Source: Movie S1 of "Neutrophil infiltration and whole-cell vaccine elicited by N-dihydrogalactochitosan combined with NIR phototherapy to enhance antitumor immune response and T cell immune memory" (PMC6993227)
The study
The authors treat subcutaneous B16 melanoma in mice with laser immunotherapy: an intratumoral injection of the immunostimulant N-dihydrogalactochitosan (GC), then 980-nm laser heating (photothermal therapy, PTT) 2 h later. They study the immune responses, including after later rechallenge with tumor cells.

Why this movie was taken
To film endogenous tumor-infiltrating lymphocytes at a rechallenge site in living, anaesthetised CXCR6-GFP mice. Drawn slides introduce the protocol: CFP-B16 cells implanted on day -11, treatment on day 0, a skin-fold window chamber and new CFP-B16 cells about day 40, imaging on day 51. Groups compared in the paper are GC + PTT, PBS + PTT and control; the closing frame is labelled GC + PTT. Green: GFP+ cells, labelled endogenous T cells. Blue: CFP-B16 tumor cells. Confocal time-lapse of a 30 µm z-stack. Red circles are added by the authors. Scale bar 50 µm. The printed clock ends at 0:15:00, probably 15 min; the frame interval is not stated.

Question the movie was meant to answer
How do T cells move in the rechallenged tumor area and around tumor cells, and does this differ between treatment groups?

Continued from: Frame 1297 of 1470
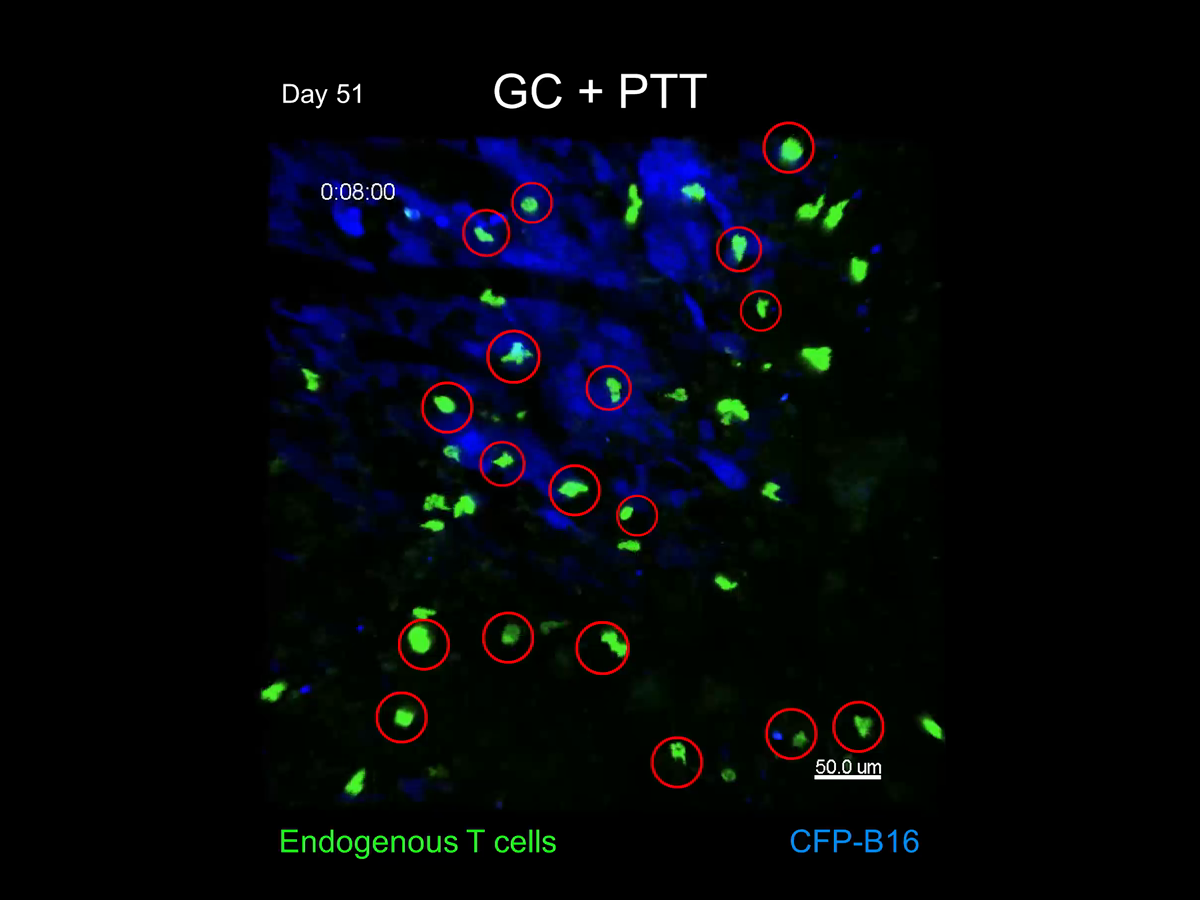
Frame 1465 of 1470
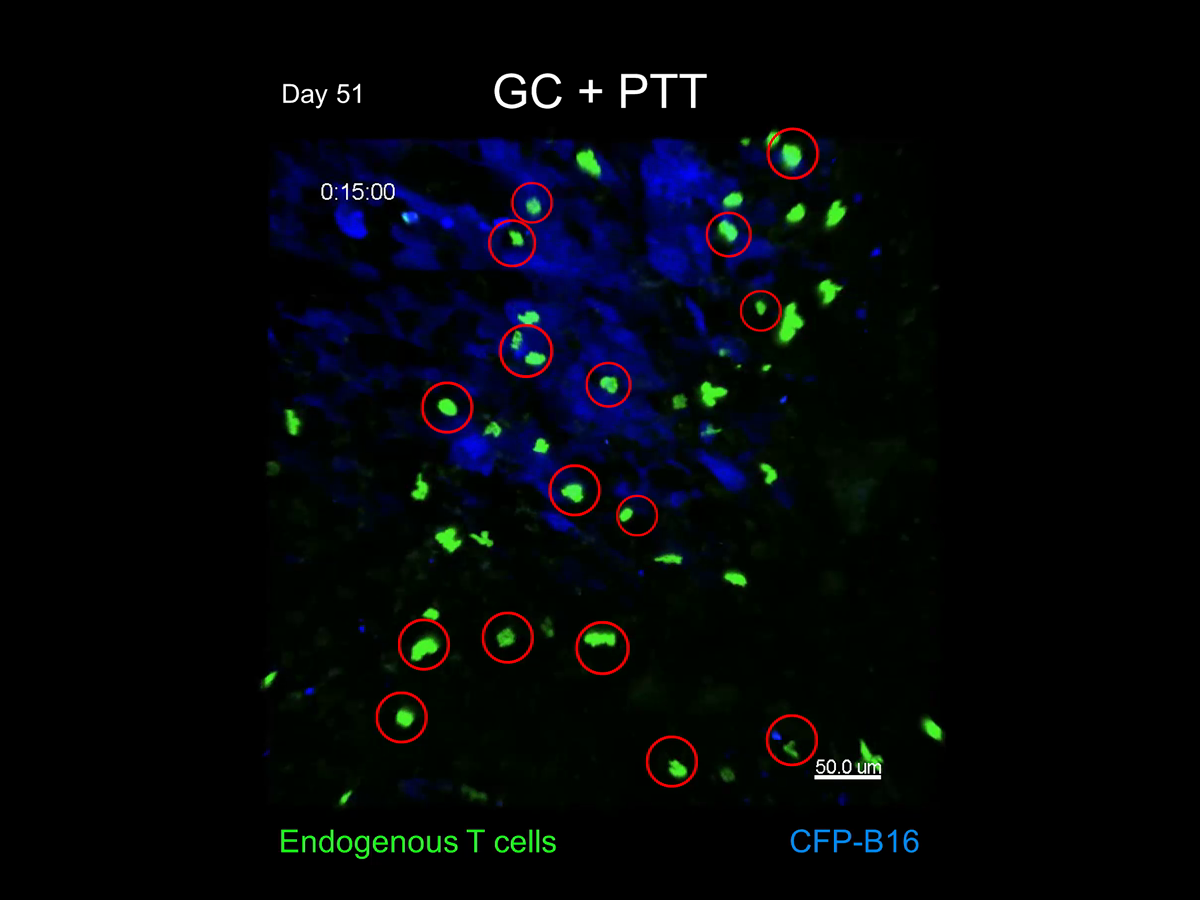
The T cells in the mouse treated with GC and heat keep switching between local probing and travel, so many are held back only temporarily. Two confined cells move off 20–30 µm and lose their circles, one crawling along a tumor edge. An uncircled cell crosses dense CFP-B16 by about 45 µm in 7 minutes, still a typical T cell pace.

Within the dense tumor, the two GFP+ cells that met at about 6 minutes draw apart at about 11 minutes, so this is a contact ending and not a division, yet they stay within about 20 µm of each other. A third cell, itself slow and circled until about 6 minutes, crawls about 30 µm and stops beside them, perhaps drawn by a local chemokine or shared antigen. Outside the tumor, one lobed cell keeps reshaping within about 20 µm of an isolated CFP+ speck it has neighboured since 0:00. Several circled cells barely change, much like the control's.

By 15 minutes CFP has dimmed by about a third, similarly in bright and faint tumor, so bleaching or a focus shift is likelier than loss of tumor cells, and killing is not shown. The three mice differ strikingly in lymphocyte motility, but with one field each and the sparsest tumor here, memory primed by GC remains a probable rather than proven cause.

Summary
Heating a tumor with GC should release antigen and stimulate antigen-presenting cells, priming T cells that later patrol a second melanoma. Drawings cover days -11 to 51; three mice are then filmed for 15 minutes each.

In the control (frames 451–688), about eight GFP+ cells sat in nearly continuous CFP-B16 tumor and stayed put from 0:00 to 15:00. In the heat-only mouse (781–1018), about 40 GFP+ cells were present. Most moved only with the tissue, but one crawled over 20 µm in the first 12 minutes, then withdrew its leading process and slid about 8 µm back by 15:00.

In the GC + PTT mouse (1111–1465), about 40 GFP+ cells occupied a patchier tumor and its surroundings. During the first 8 minutes roughly half moved more than 20 µm, two of them at 7–8 µm per minute, while others reshaped locally. Two cells met inside the tumor at about 6 minutes and parted at about 11; a third then joined them. CFP dimmed in all three mice, most here (about a third), probably by bleaching or focus; no tumor cell was clearly lost. Search and contact were seen, but not killing.

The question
The movie answers partly. Lymphocyte movement differed between the three mice shown: none crawled in the control (451–688), one clearly did in heat-only (781–1018), and about half did after GC + PTT (1111–1465), switching between travel and confinement. Around tumor cells, some crossed dense CFP or followed its edge, while others were held locally, both inside and outside the tumor. Circled cells were mostly the confined ones.

Whether treatment caused this is not settled. Each group is one field, the GC + PTT tumor is sparsest, the control may differ in tumor history, and GFP does not prove T cell identity. Antigen recognition and killing were not shown.

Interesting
1. Infiltration and motility separate: heat-only and GC + PTT fields held similar GFP+ numbers but moved very differently. GC may change T cell state more than recruitment, or looser, better oxygenated tumor may free the cells; in other tumors T cells crawl at about 2 µm per minute in poorly oxygenated cores and faster at margins (PMC6423744). The contrast is clear here, its cause uncertain. Test: track cells in regions matched for density and oxygen across many mice, and transfer T cells from each group into identical tumors.

2. After GC + PTT, several GFP+ cells were confined away from dense CFP. They may be contacting antigen-presenting cells, or be trapped by matrix. Confinement is fairly sure, the partner unknown. Test: label CD11c+ cells, image collagen by second harmonic generation, add a calcium reporter and block MHC.

3. Small CFP+ specks lie beyond the tumor edge, and one lobed GFP+ cell kept reshaping within about 20 µm of such a speck from 0:00 to 15:00. The specks could be apoptotic debris, isolated tumor cells or phagocytes carrying CFP; I am unsure which. Test: combine a caspase reporter in the B16 cells with macrophage labelling and hours-long imaging.

